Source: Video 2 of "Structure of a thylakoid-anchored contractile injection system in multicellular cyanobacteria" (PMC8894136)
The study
The authors examine a contractile injection system (CIS), a phage-tail-like protein machine, in the multicellular filamentous cyanobacterium Anabaena sp. PCC 7120. They study its structure, where it sits in the cell, and what happens to cells and CISs under stress.

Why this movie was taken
It is part of the stress experiments. Anabaena expressing Cis11–sfGFP (a CIS baseplate component fused to green fluorescent protein) was treated with UV-C light (6–8 min in the methods), placed on BG11 agar and filmed by spinning-disk fluorescence microscopy. Magenta is the red autofluorescence of chlorophyll, used as a marker for living cells. Green is the channel for Cis11–sfGFP; it also picks up unspecific green autofluorescence, which in viable cells is normally superimposed by the chlorophyll signal. Single panel. One frame every 2 min for 1 h; the printed clock reads hours:minutes, and 00:00 is about 15 min after UV treatment. Scale bar 10 µm.

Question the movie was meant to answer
Does UV stress change the cells of an Anabaena filament over the following hour, and if so, which cells, when and how?

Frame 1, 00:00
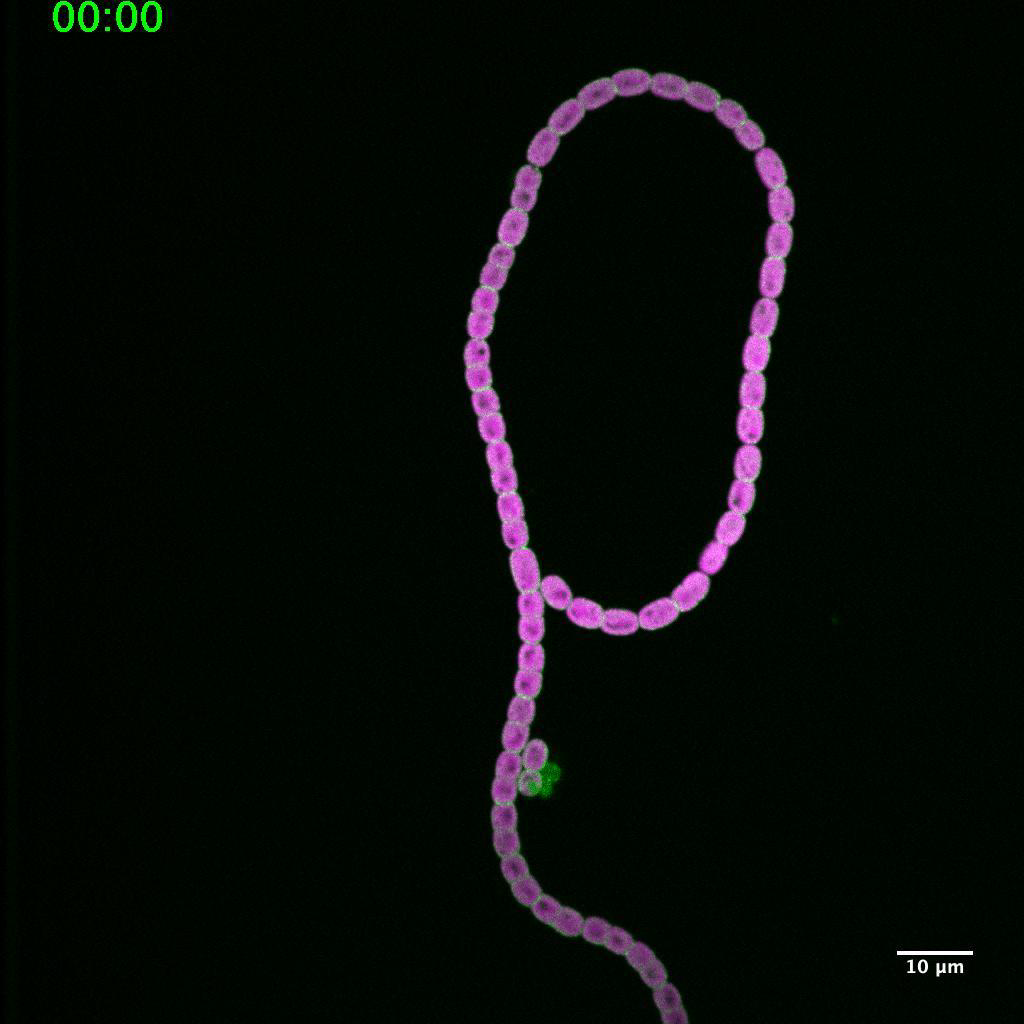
Anabaena grows as a chain of cells inside one continuous outer membrane. Septal junctions connect neighbouring cells, so damage in one cell could matter to the next. Each vegetative cell photosynthesises on thylakoids, which lie mostly toward the cell periphery around a centre holding DNA and carboxysomes. The contractile injection system resembles a phage tail: a sheath contracts on a baseplate and drives out an inner tube. Cis11–sfGFP tags that baseplate. UV-C is known to cause DNA lesions and to injure photosynthetic machinery, so the movie asks whether stressed cells keep, reorganise or lose their thylakoids, and whether neighbours respond together.

About 15 min after UV, the long filament still looks intact. Its cells are plump and joined, and all retain chlorophyll signal, often weaker in the centre as expected for peripheral thylakoids. Short paired cells suggest recent divisions; no obvious chlorophyll-poor heterocyst stands out. GFP-channel signal is faint along cell edges and septa, but autofluorescence contributes, so it cannot be read as CIS position alone. The exception is a separate two-cell fragment: one cell has reduced chlorophyll signal and abuts a GFP-channel-bright clump, probably debris from a dead cell. Whether UV caused that is unknown.

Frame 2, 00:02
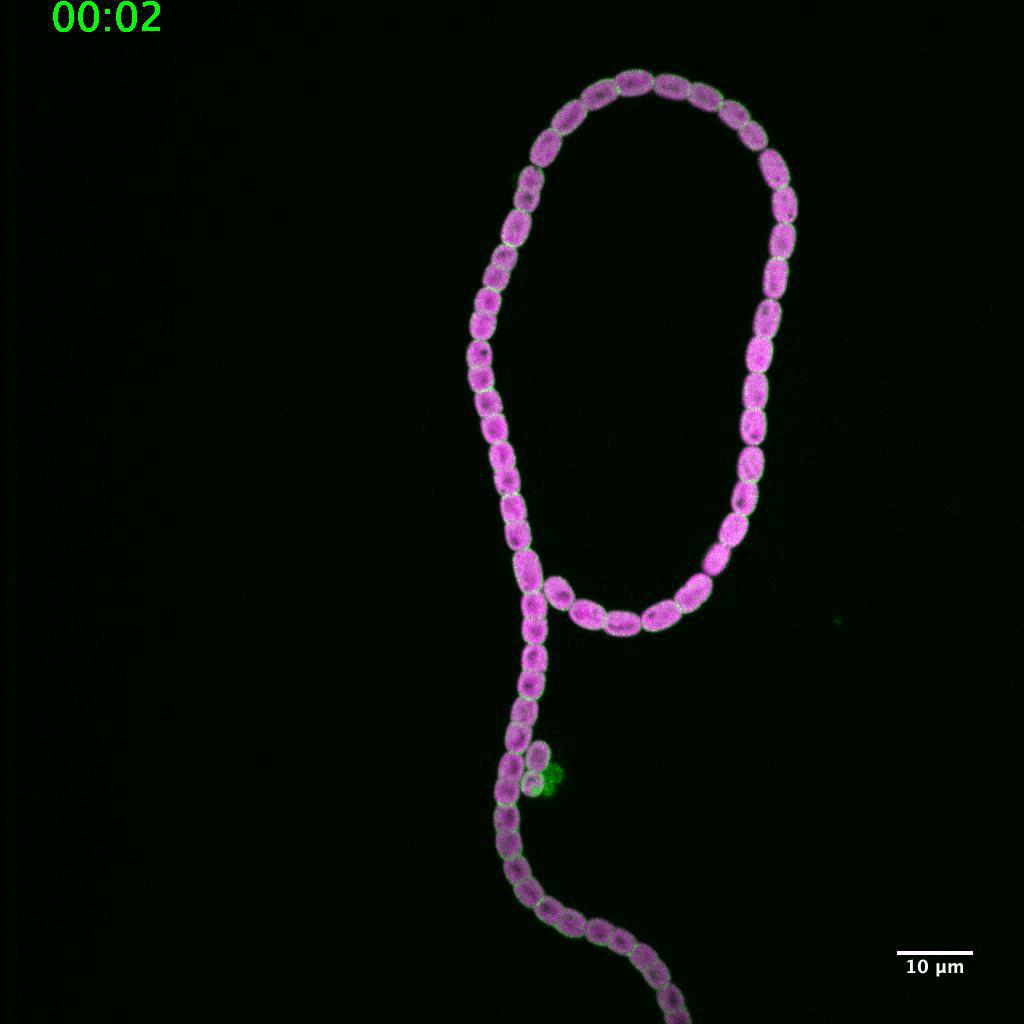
The filament's cells are holding steady about 17 min after UV. Every cell in the long chain keeps its chlorophyll signal, its plump outline and its contacts with its neighbours, and even the small chlorophyll-poor spots inside individual cells stay in place. Cells have therefore not visibly lost turgor or rearranged their thylakoids on a scale of two minutes. This does not show they are unharmed: DNA lesions and photosystem damage could already be present without altering cell shape or chlorophyll fluorescence, and any visible consequences would probably need time to develop.

The weak cell of the two-cell fragment does change: its chlorophyll signal rises by about half and part of its dark interior fills in. Its partner stays constant, so a focus shift is an unlikely cause, although the cell could have turned. Pigment is therefore still present, and the rise may mean that absorbed light is being used less well for photosynthesis. There is no sign of damage spreading to the partner. The filament, fragment and debris all shift together, which points to sample drift rather than gliding.

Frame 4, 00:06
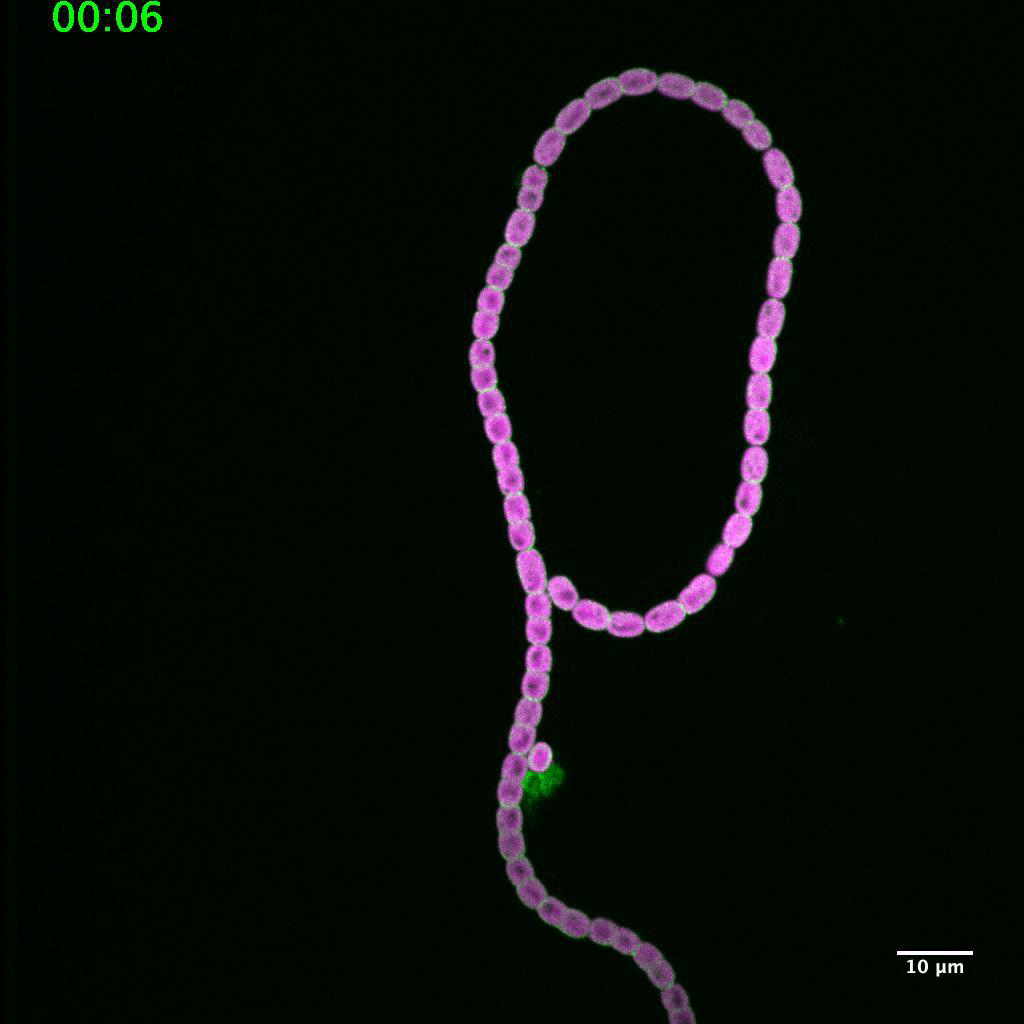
The weaker cell of the two-cell fragment dies in this interval and apparently bursts. After its brief chlorophyll rise it has lost about half of that signal by 00:04 but still has a cell outline; by 00:06 the pigment signal and the outline are gone, and ragged, diffuse GFP-channel material occupies its place beside the older clump. Pigment signal starts to fall before the shape does, and the envelope then probably gives way and spills contents under turgor. This supports reading the older clump as remains of a cell that died the same way. The signal could be Cis11–sfGFP, autofluorescence or both, so it does not show that CISs fired.

The surviving partner now brightens throughout, its chlorophyll signal rising by about 45% in four minutes while the cells next to it stay constant, and it looks slightly more compact. Focus cannot explain a rise in one cell alone, so this is probably stress: less of the absorbed light may be driving photosynthesis. The long filament keeps its chlorophyll and shape, even in cells touching the debris, so contact with lysed material has not visibly harmed them. Because the dead cell was already weak at the start, UV may not be the only cause.

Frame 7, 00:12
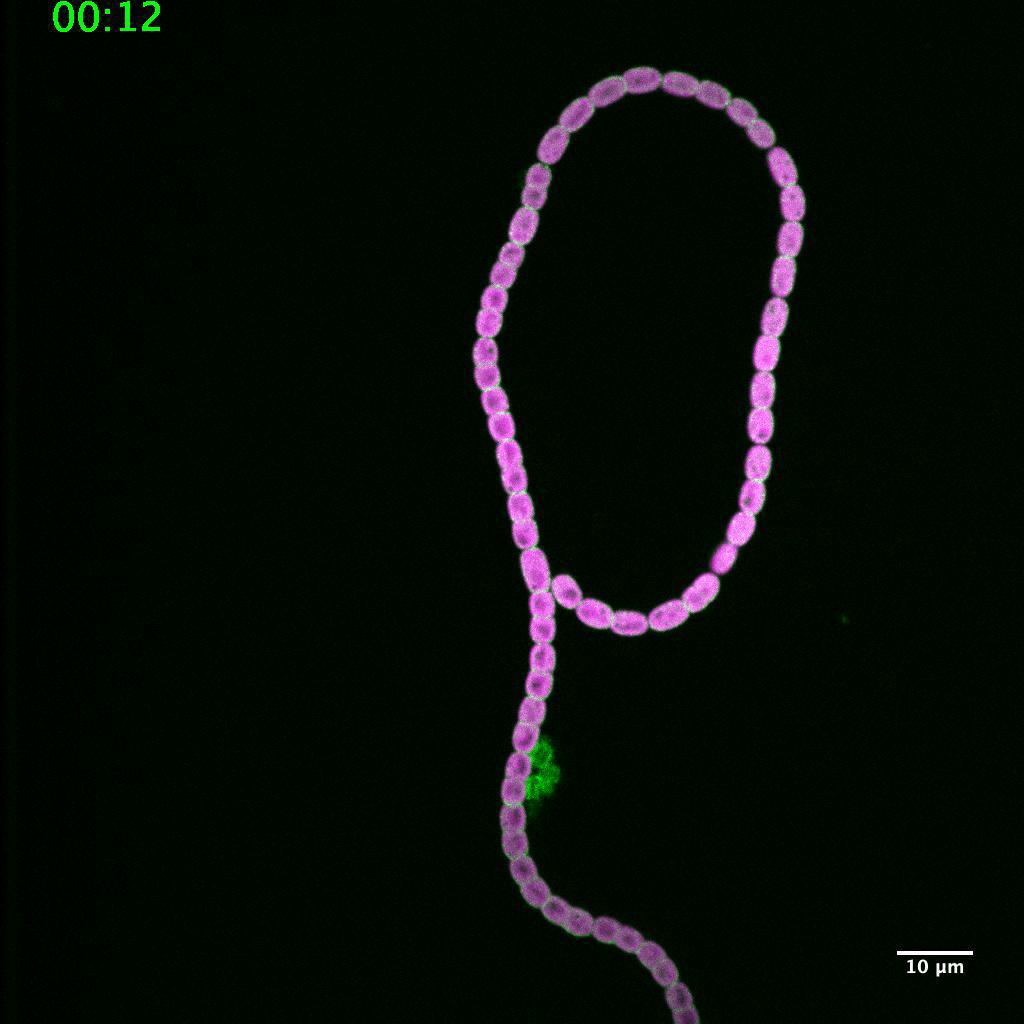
The last living cell of the short fragment dies abruptly between 00:06 and 00:08, so its brightening and compact shape were early signs of failure. Its chlorophyll signal disappears within one two-minute step, too fast for ordinary, regulated pigment breakdown. Sudden membrane failure is more likely, with pigment-proteins dispersed, leaked or quenched. The membranes themselves need not vanish: the same study's tomogram of a ghost cell still shows thylakoid sheets. A roughly cell-sized, hollow outline in the GFP channel remains through 00:12, which suggests a ghost rather than complete dispersal. Autofluorescence could contribute, so this outline does not locate CISs.

The two neighbours died within minutes of each other. Damage could have passed through their septum, or both could have been failing from shared injury; the movie cannot separate these. The long filament's cells keep their chlorophyll and plump shape, even beside the remains, so lateral contact with lysed material has not triggered visible death by about 27 min after UV. Their GFP-channel signal, however, has crept up steadily and is now about a fifth above its starting level, so the living cells are slowly changing.

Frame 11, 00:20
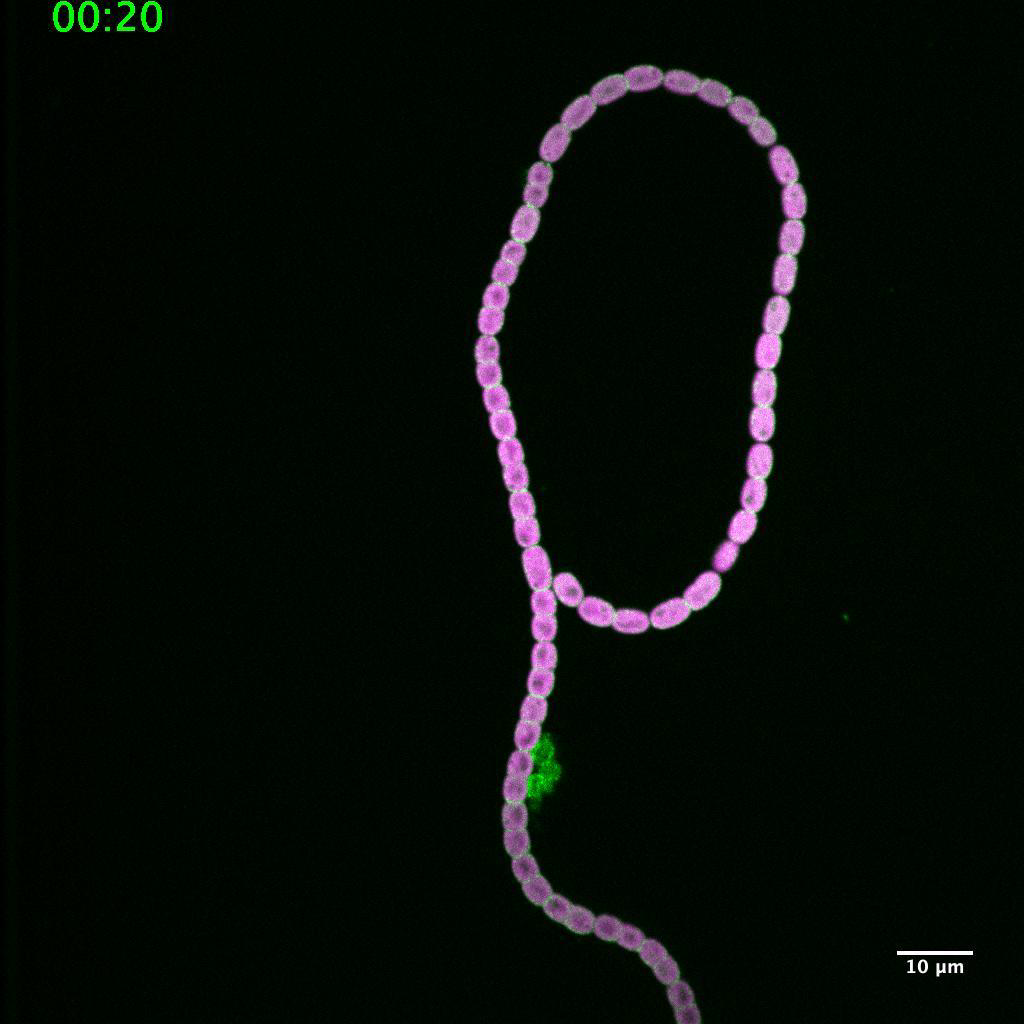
The long filament's cells share a gradual change, although none dies. The GFP-channel signal inside them rises by about 15% over these eight minutes, continuing a steady climb since the start, while chlorophyll signal stays level. The cell interior gains more than the edge, so the edge and septa stand out less. The steady, widespread rise differs from the sudden pigment loss in the short fragment and suggests that many cells are responding in parallel to the same treatment, rather than to a wave spreading from the dead cells.

Because chlorophyll does not fall, neither bleaching nor loss of pigment unmasking a hidden background explains the shift. The cells may hold more or redistributed Cis11–sfGFP, or more green autofluorescence from stress or from repeated illumination; the channel cannot tell these apart. One small, narrow cell in the loop hardly gains at all, so cells probably differ in physiology or reporter content. The ghost remains keep their place, which argues against rapid dispersal.

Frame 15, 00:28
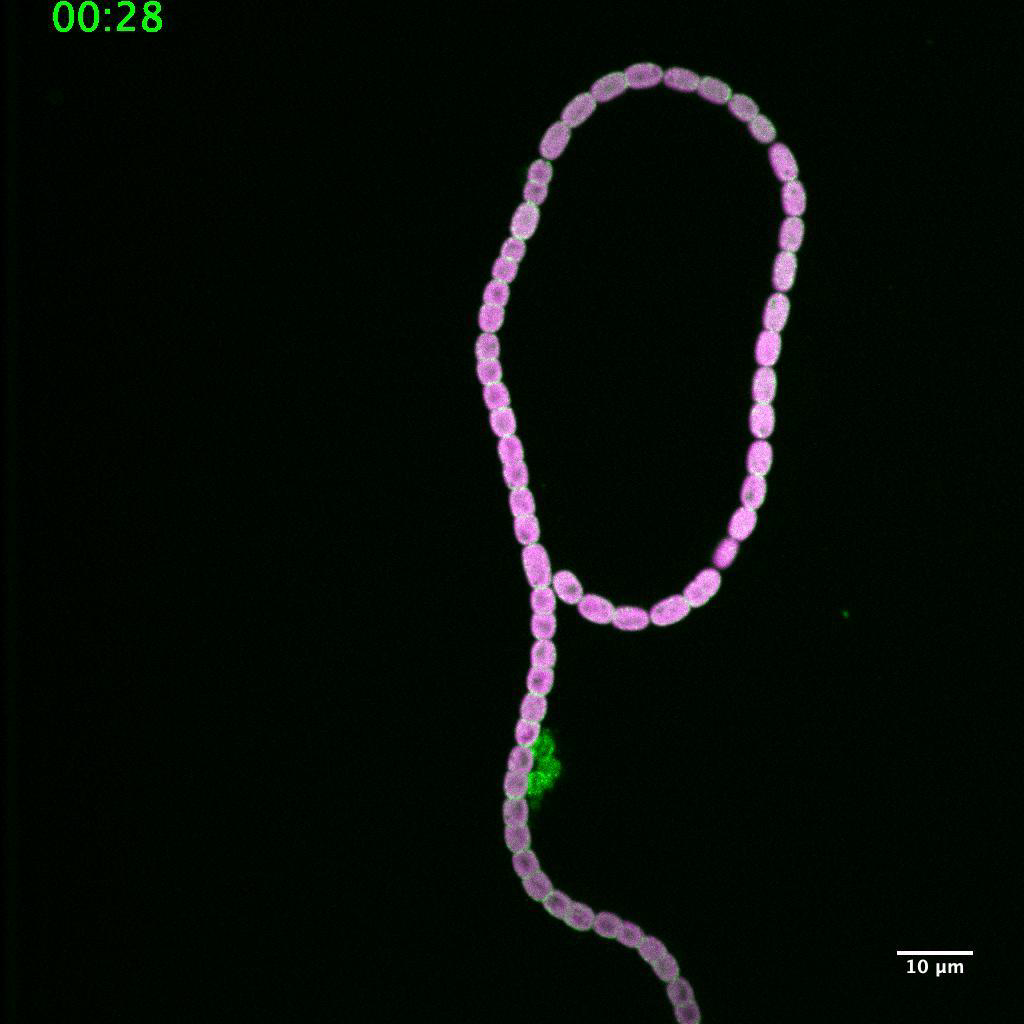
The long filament's cells carry on with the same slow, shared shift and stay alive in outline about 43 minutes after UV. The GFP-channel signal gains roughly another tenth, throughout the chain and without any abrupt step, and is now about 55% above its starting level; chlorophyll signal holds or rises slightly. Older remains beside the chain do not brighten over these eight minutes, so the gain belongs to living cells rather than to a change in illumination. Cells keep their plump shape and septal contacts, so envelopes and turgor appear to be holding while reporter or autofluorescence increases inside.

The small, narrow cell in the loop still stays chlorophyll-dominated between neighbours that have shifted. In Anabaena, septal junctions let small molecules pass between cells, yet this contrast persists, so the change probably depends at least partly on each cell's own state. No cell has died since the short fragment was lost. Most cells touching its remains look like their neighbours, but one short cell there has become slightly brighter in chlorophyll by 00:28, by about a tenth.

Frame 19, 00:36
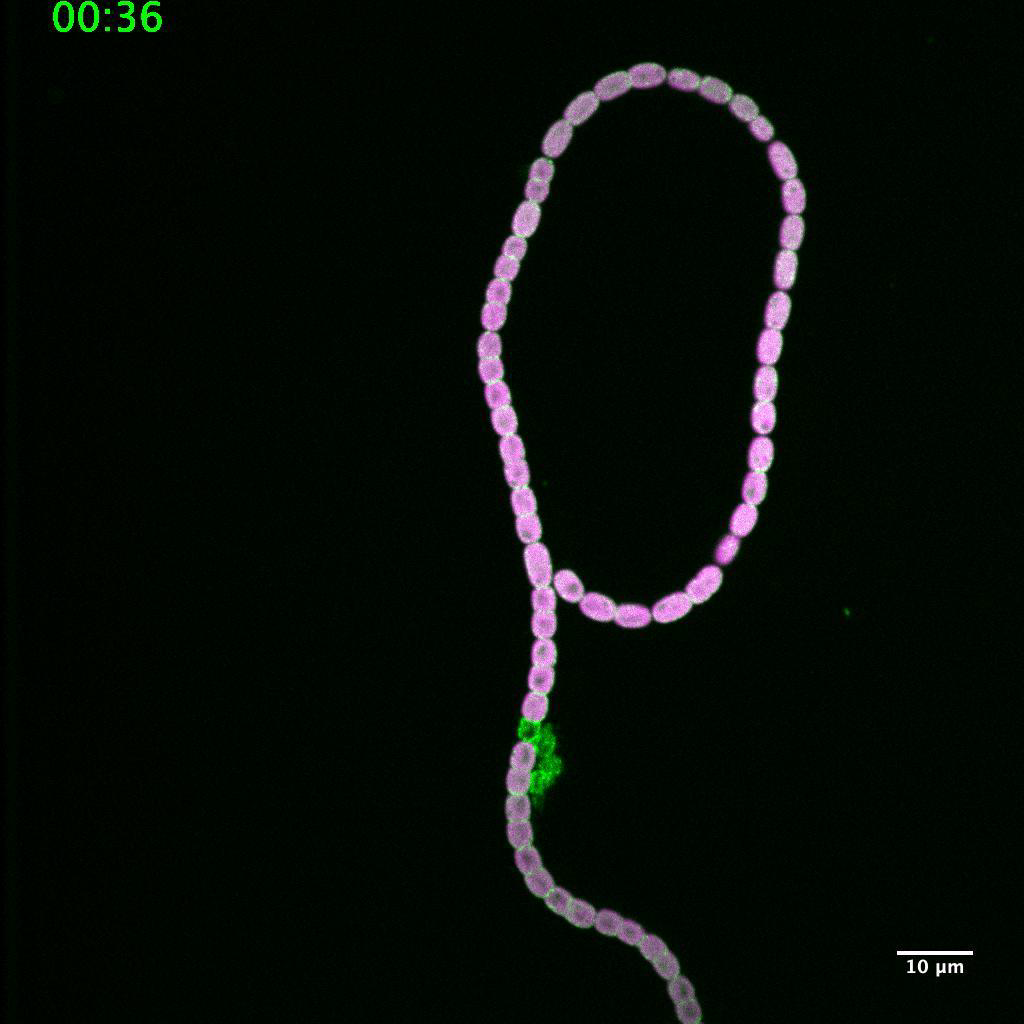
The long filament loses its first cell about 50 minutes after UV: one of the short cells beside the old remains fails in an ordered sequence. Its chlorophyll fluorescence climbs to about 40% above its level at 00:20 by 00:32, drops sharply by 00:34 with the outline still present, and by 00:36 only a hollow, cell-sized ghost remains in the GFP channel. That GFP-channel signal is no stronger than just before death; it only stands out because chlorophyll has gone. The brightening probably means absorbed light was no longer feeding photosynthesis and was re-emitted as fluorescence. Phycobilisomes detached from the photosystems could add to it, since phycobilins also contribute to red fluorescence in cyanobacteria [PMC4673099]. The fragment's second cell also brightened before dying, so this may be a common prelude.

Both chain neighbours keep chlorophyll and shape, so damage has not visibly crossed the septa. In filamentous Nostoc, septal junctions close after UV or when the proton motive force is lost [PMC9722847], which could isolate the casualty here. This cell lies against the debris, so contact could have contributed; yet other touching cells survive, so contact alone is not sufficient.

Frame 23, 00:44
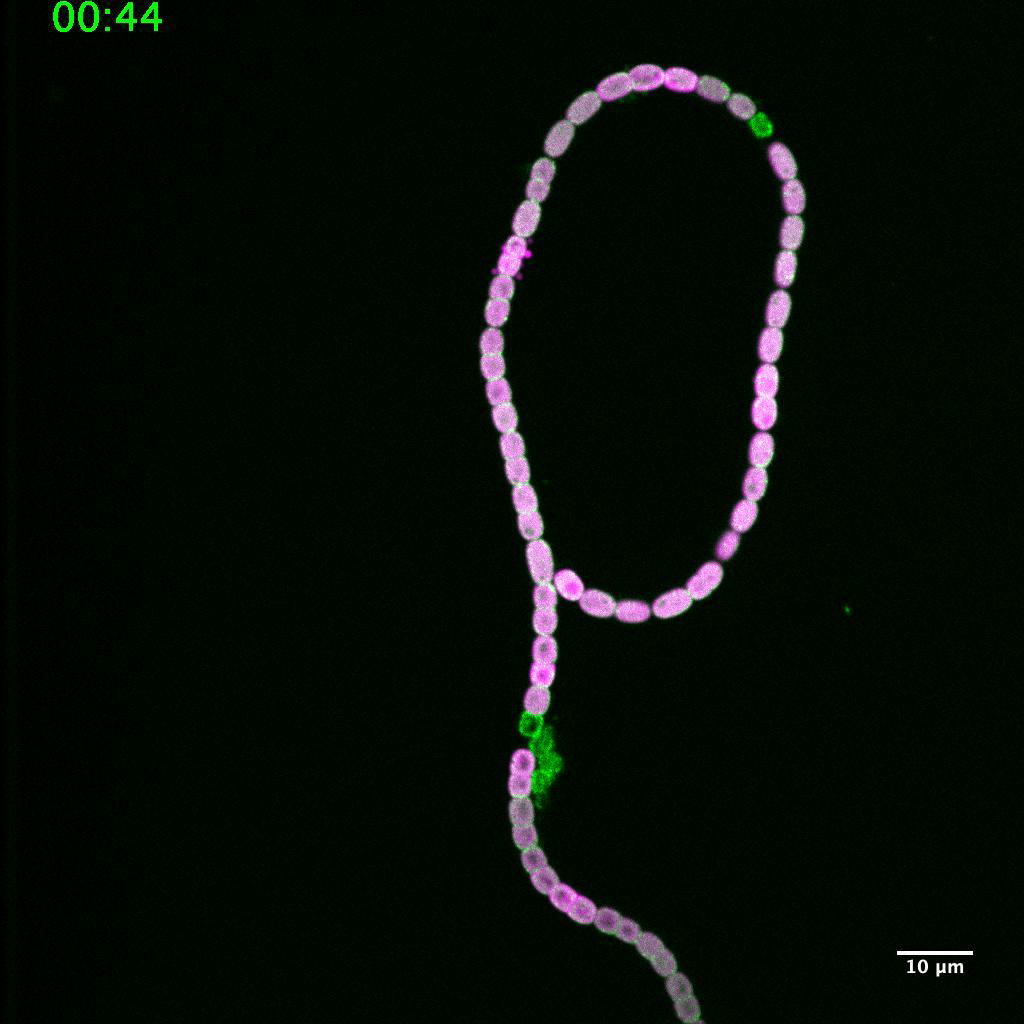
Cell death now breaks out away from the old debris. A small cell on the upper loop throws out chlorophyll-bearing, GFP-poor blebs at 00:38 and is a ghost without chlorophyll signal by 00:40. Death therefore does not require contact with remains. At 00:38 the cell body still holds about four-fifths of its chlorophyll signal, so here the envelope deforms before most of that signal is lost. The blebs could carry thylakoid fragments or released pigment-protein.

By 00:44 two adjoining short cells on the opposite flank brighten and bleb together. Chlorophyll also brightens in about a dozen cells in all, at the loop's top, its free end, beside the debris, farther down the chain and, faintly, in a pair lower on the loop's flank. Several are adjacent pairs, probably sisters sharing a physiological state or coupled through their septum, while cells between these sites look unchanged. Such separate, near-simultaneous sites fit individual damage thresholds better than a single travelling wave.

The first ghost in the chain keeps its outline, but a gap opens on one side, suggesting the filament is starting to break there.

